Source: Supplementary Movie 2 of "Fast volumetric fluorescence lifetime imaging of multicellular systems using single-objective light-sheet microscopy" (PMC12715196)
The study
The authors combine single-objective light-sheet microscopy with a pulsed 488 nm laser and a time-gated SPAD array camera, to map fluorescence lifetime in 3D in embryonic organoids (gastruloids, aggregates of mouse embryonic stem cells).

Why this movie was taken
It is a proof of concept for 3D time-lapse lifetime imaging of live tissue. One live gastruloid, about 2 days after aggregation, has its membranes stained with Flipper-TR, a dye whose lifetime is used as a readout of membrane tension. Colour gives the long lifetime of a two-component fit with the short one fixed, from 3.5 ns (blue) to 6.5 ns (orange); brightness probably follows intensity (not stated). Single panel: first 2D planes at increasing depth, then one plane over time. Depth and time are printed, from 6 µm, 0:03 to 24 µm, 46:10 (apparently min:s). Probably the organoid imaged as a 30-plane stack every 1.5 min. Scale bar 25 µm.

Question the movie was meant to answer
What does the long Flipper-TR lifetime look like at different depths of the organoid, and does it, or the arrangement of the cells, change over time?

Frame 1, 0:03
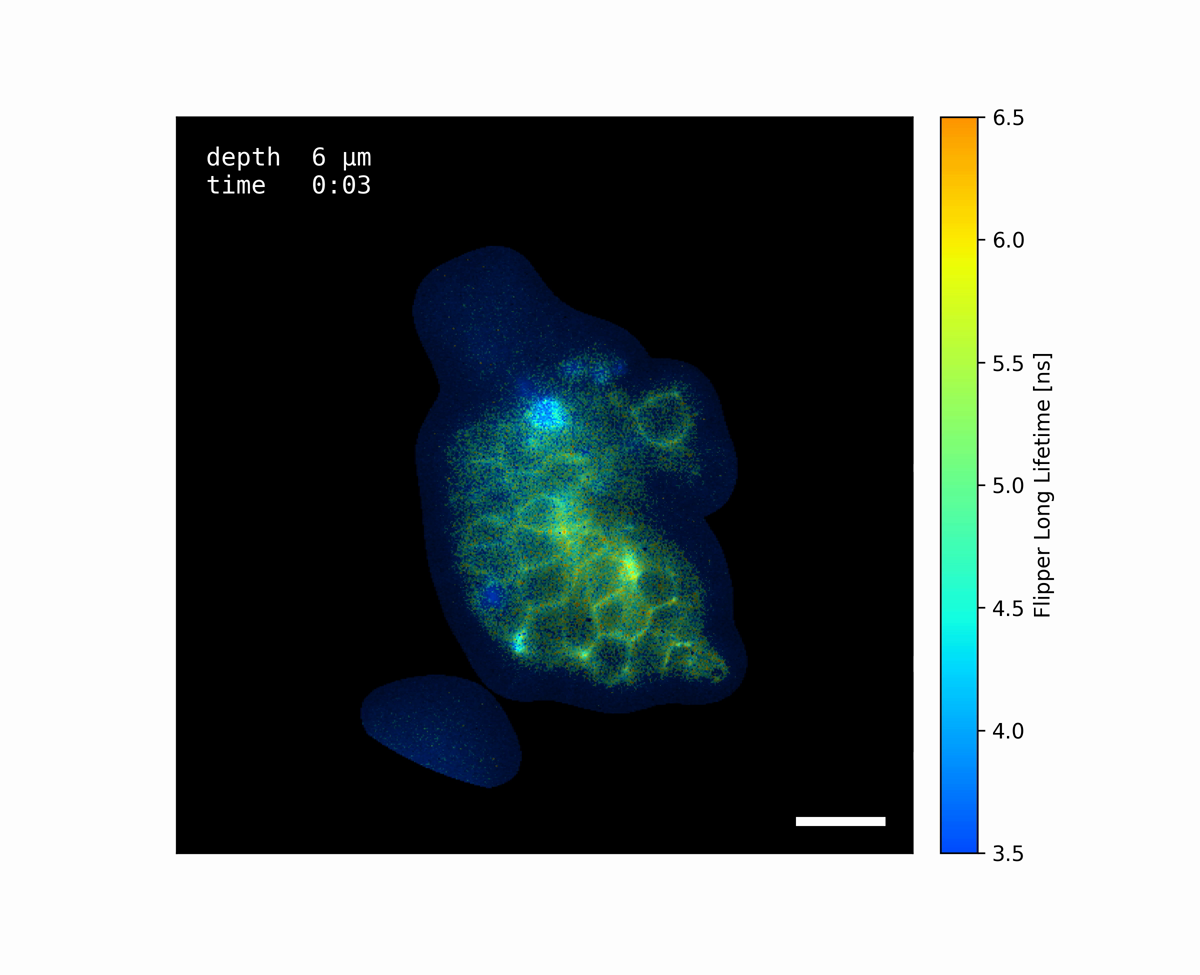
A gastruloid at about two days is a compact ball of mouse embryonic stem cells, before it elongates. In such aggregates cadherins hold neighbours together while cortical actomyosin pulls on each cell surface, and the balance sets cell shape and packing. Flipper-TR inserts into the plasma membrane, where tighter lipid packing flattens the probe and lengthens its lifetime. Higher tension often does this too, but so can lipid composition, so lifetime is not a pure force gauge. The movie asks how this membrane state varies with depth, then over time.

At 6 µm, the cells at one end are closely packed, their shared membranes forming polygons roughly 15 µm across, with lifetimes of about 4.8 to 5.1 ns at the clearer contacts. Toward the other end the outlines blur and lifetimes fall to about 4.3 to 4.8 ns, perhaps because the plane grazes cell surfaces there. One cell at the margin is rounded and has few visible contacts; it could be loosely attached or in mitosis. A compact body about 10 µm wide reads near 4 ns and lacks a membrane outline, so it is probably a dying cell or debris, or dye in disordered internal membranes. The faint halo around the tissue is background, not low-tension membrane. One plane cannot yet show any change.

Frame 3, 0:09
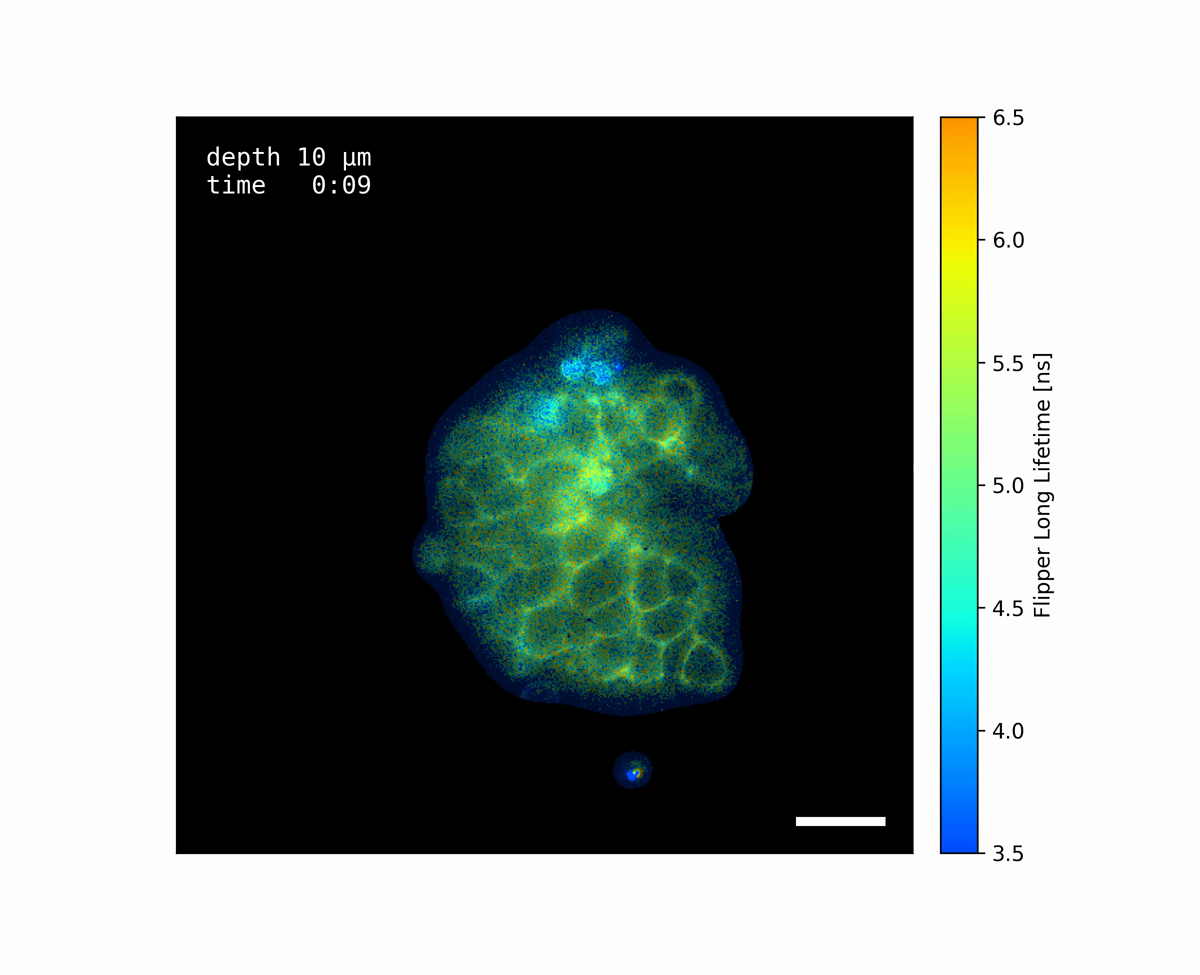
Six seconds is too short for cells to rearrange, so going from 6 to 10 µm shows how the gastruloid is built. Deeper in, cells are joined across nearly the whole section. Polygonal outlines now appear in the half that was blurred, and contacts in both halves read about 4.6 to 5.2 ns, with the same median near 4.9 ns. This supports the idea that the first plane grazed cell surfaces there, and argues against a real low-tension region. Contacts also read slightly higher than at 6 µm in the end that was already clear. Less short-lifetime background near the surface could do that, as could a real difference.

The rounded marginal cell now meets neighbours, with a bright contact at its inner side, so it is less likely to be loosely attached, though mitosis remains possible. A cleft still separates its lobe from the main mass, so the aggregate is not a smooth ball.

The low-lifetime body fades as two similar ones sharpen near the margin, at about 4 to 4.3 ns. Such a cluster would fit shed apoptotic fragments, but no death marker confirms it.

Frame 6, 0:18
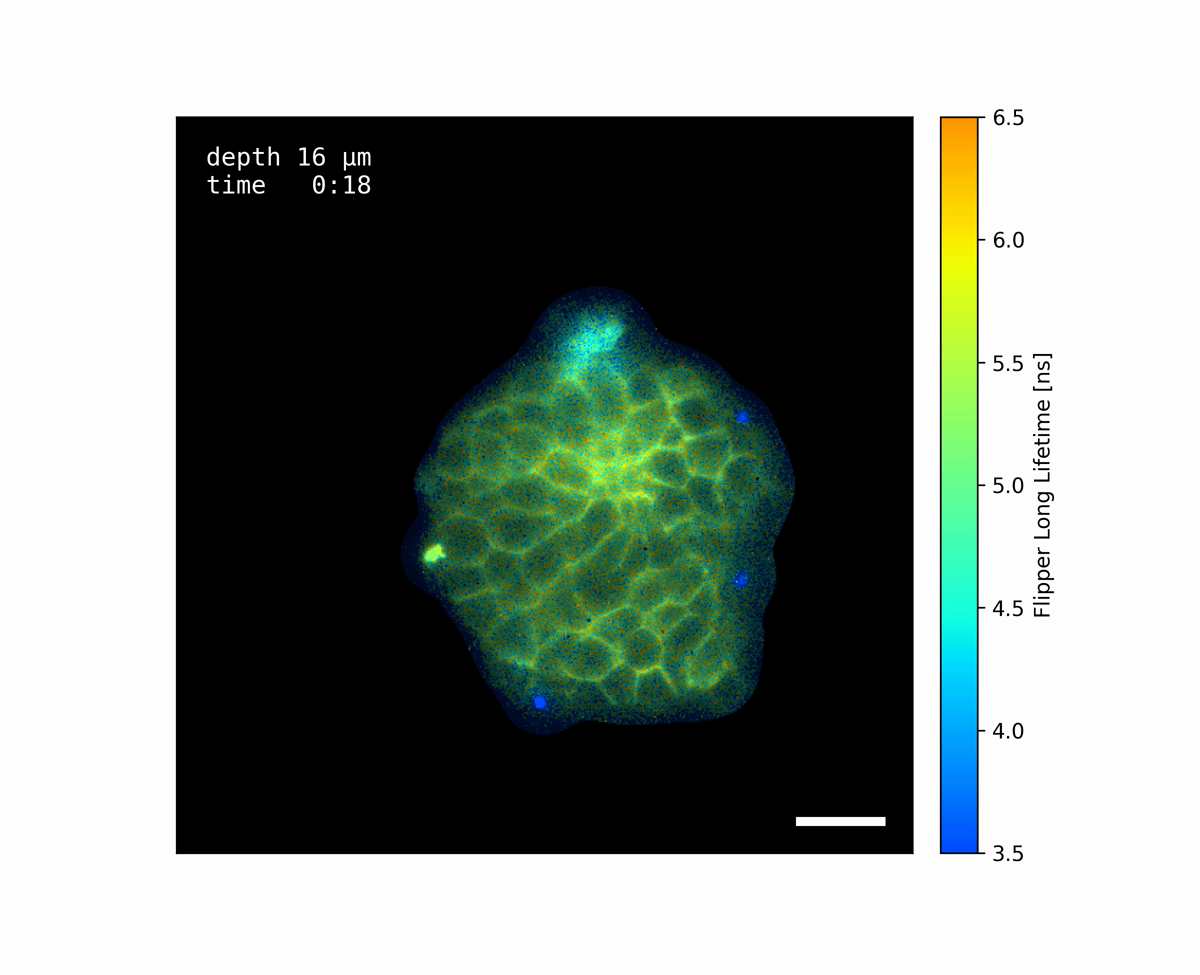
Beneath its lobed surface, the gastruloid is one continuous tissue. The planes from 10 to 16 µm were taken within nine seconds, so they again show architecture, not movement. Cells now bridge the cleft, leaving a shallow notch, so it was a surface groove rather than a division between lobes.

Several cells around a bright off-centre focus are elongated and point toward it, like a rosette. In stem-cell-derived embryo models, rosettes form and open lumina as cells leave naive pluripotency (PMC8677818). That may be happening here, but no polarity marker or clear lumen shows it; crowded or obliquely cut membranes could also brighten the focus. Its lifetime, about 5.3 to 5.4 ns, is only slightly above that of the surrounding contacts, so brightness alone does not indicate higher tension.

Most contacts read 5.0 to 5.4 ns. They rise from near 5.0 at 10 µm to 5.2 at 14 µm and then level off, as expected if short-lifetime background or grazed surfaces pull the outermost planes down. The low-lifetime bodies give way to a diffuse patch near 4.5 ns at the same pole, consistent with a dying cell or accumulated debris. A small bright spot on one flank reads about 5.3 ns, so not all marginal debris has a short lifetime.

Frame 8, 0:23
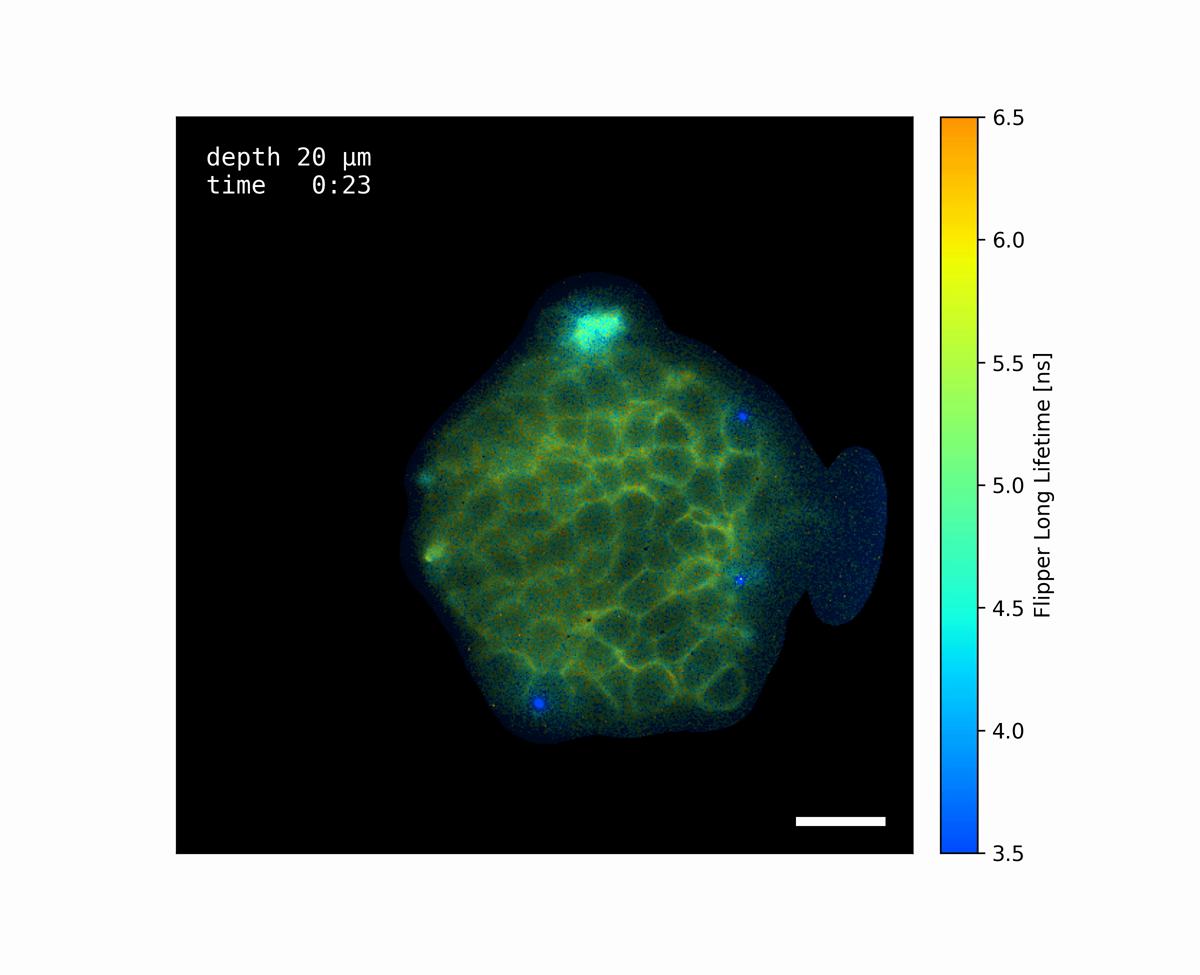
The gastruloid stays solid as the optical section moves from 16 to 20 µm. The five seconds involved are again too short for cells to rearrange, so the differences are architectural. The bright focus weakens by 18 µm and is replaced by small, closely packed cell outlines about 10 µm across, with no lumen beneath it. That makes an opened cavity less likely, though a shallow rosette, or membranes cut obliquely, would still fit. Thin contacts also crowd together near one flank, perhaps where narrow cells wedge between neighbours.

Contacts still read about 5.0 to 5.4 ns, with the same median near 5.2 as at 14 µm, so the rise seen in the outer planes does not continue inward. There is no membrane-state gradient between 14 and 20 µm, although scattering probably blurs the deeper outlines. The patch at the pole sharpens into a compact body near 4.5 to 4.8 ns, so its earlier diffuseness was probably defocus; a dying cell or debris remains plausible. The faint outgrowth beside the flank shows no cell outlines and is probably background, not a low-tension protrusion.

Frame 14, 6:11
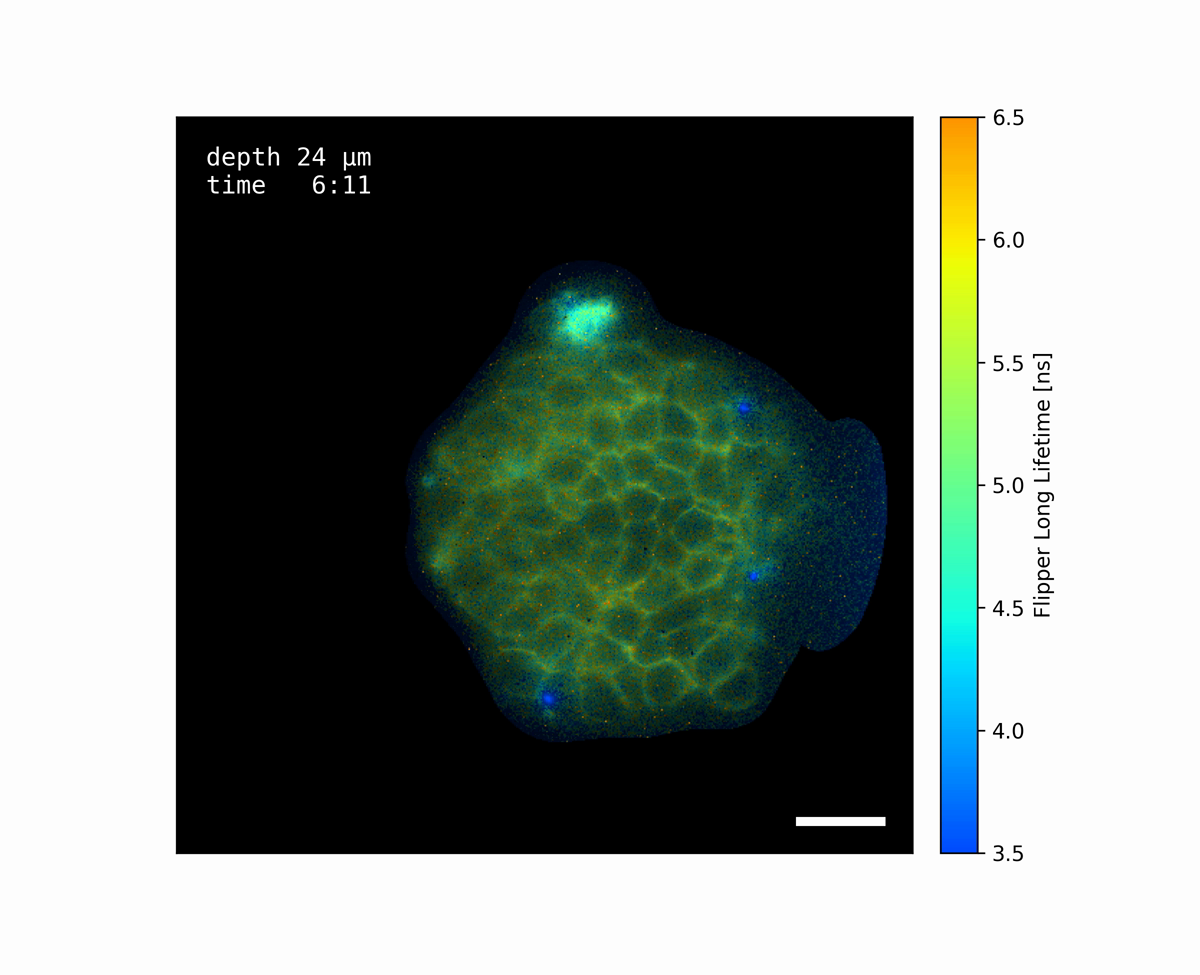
The cells largely hold their positions while membrane state stays steady. The depth scan ends at 24 µm, though the image labelled 24 µm at 0:29 is the same as the one labelled 22 µm. From about 2 to 6 min this one plane is followed, and changes can now be read as time. The arc of contacts across the interior and the polygons around it persist, with no clear neighbour exchange or division. Cortical tension and adhesion are probably near balance on this scale; in other stem-cell aggregates, rearrangements usually take tens of minutes or longer. The tissue turns by about 2° and shifts by about a micrometre, so where a few contacts brighten or fade, slight movement through the plane is likelier than remodelling.

Lifetimes at contacts remain about 5.0 to 5.5 ns, with a median near 5.2, without a sustained trend. Small puncta near the margin, at or below about 3.5 ns, persist too. Endocytosed dye in looser internal membranes would fit, as would autofluorescent debris. The body at the pole keeps its compact shape at about 4.7 to 4.8 ns, without visible fragmentation or clearance.

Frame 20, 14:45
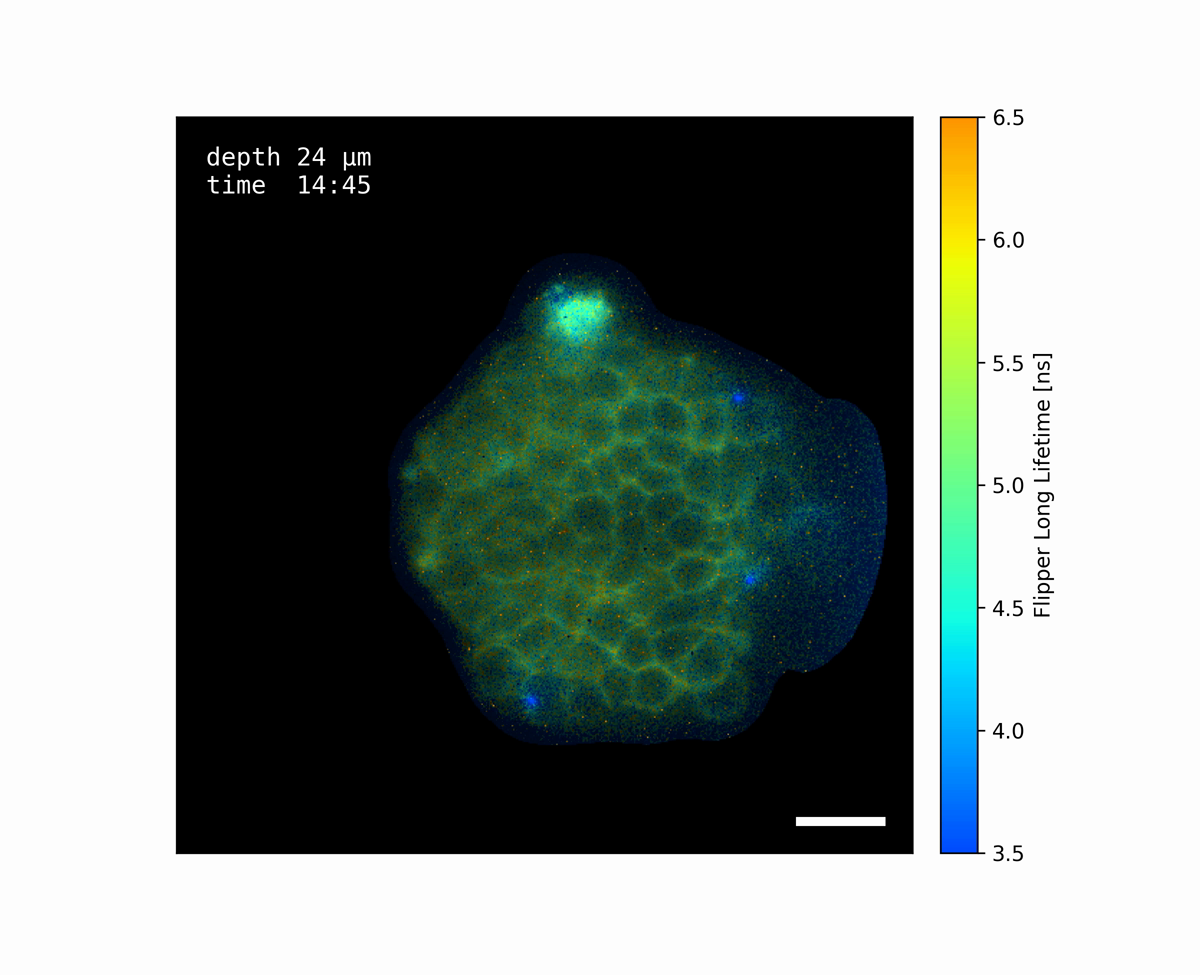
The gastruloid slowly spreads in this plane while its cells keep their neighbours, and their membranes begin to loosen or to read lower. Over about eight and a half minutes the spacing between recognisable contacts grows by about 3%, nearly equally in both directions, and the flank opposite the diffuse outgrowth moves outward by roughly 5 µm. The whole pattern widens together, with little turning, which argues against rigid drift and against cells sliding past one another. Swelling or gentle flattening would fit.

The cell outlines now resemble those first seen at 20 µm about as well as those at 22 µm, so the plane probably cuts slightly shallower tissue. The 20 µm pattern must itself be enlarged by 4 to 5% to match, so a changed level alone does not explain the spread. Toward the outgrowth, a fan of narrow contacts gives way to rounder outlines, probably for the same reason. No division is evident.

Contacts drop from about 5.2 to between 5.0 and 5.1 ns, gradually from about 9 min and in the same tracked cells. The body at the pole becomes rounder but stays near 4.8 ns, so the change is not shared by every labelled structure. Lower tension, altered lipids or a growing share of background in weaker membranes could cause it.

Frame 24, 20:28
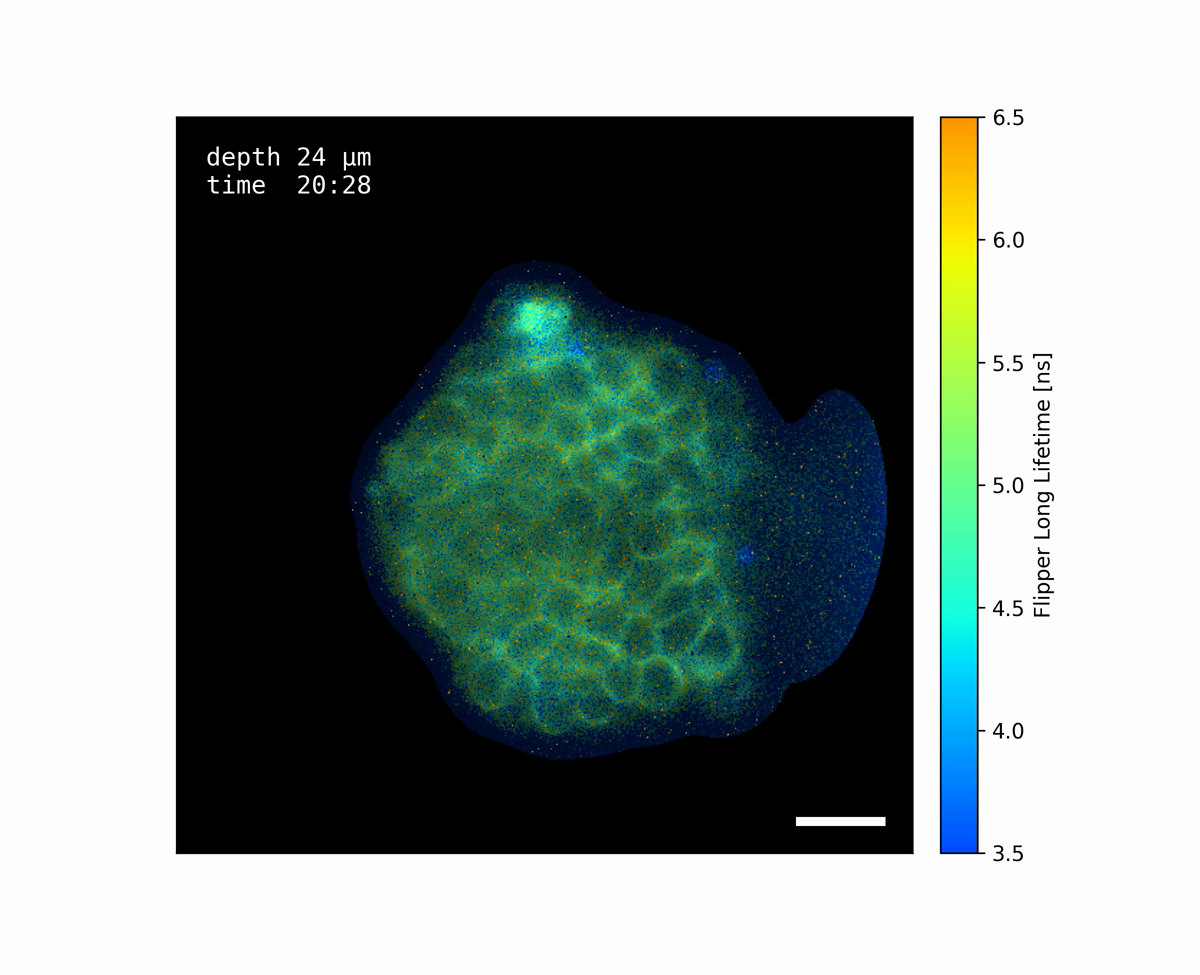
The gastruloid turns and shifts, while its contact lifetime keeps drifting down. The pole carrying the compact body moves sideways by about 11 µm while the opposite pole hardly shifts, and the two flanks move in opposite directions along the pole-to-pole axis. This fits a turn of about 6° plus drift, mostly after 16:11. Contact spacing also grows by another 2 to 3% up to 19:02, then pauses.

By 19:02 the cell pattern fits the tissue first seen at 20 µm better than that at 22 µm, once enlarged by 6 to 8%. The aggregate has therefore moved a few micrometres along the depth axis and has also spread.

Lifetimes at contacts fall steadily from a median near 5.1 to just under 5.0 ns, with no abrupt step at the fastest movement. Contacts at 20 µm read 5.2 ns in the first scan, and the same cells now read about 4.9 to 5.0, so sampling another level does not explain the drop. Lower membrane tension or looser lipid packing could, as could background: dimmer membrane reads about 0.2 ns lower within a single image. The body stays near 4.8 ns. Contacts at the opposite pole remain recognisable, and no neighbour exchange or division is clear.

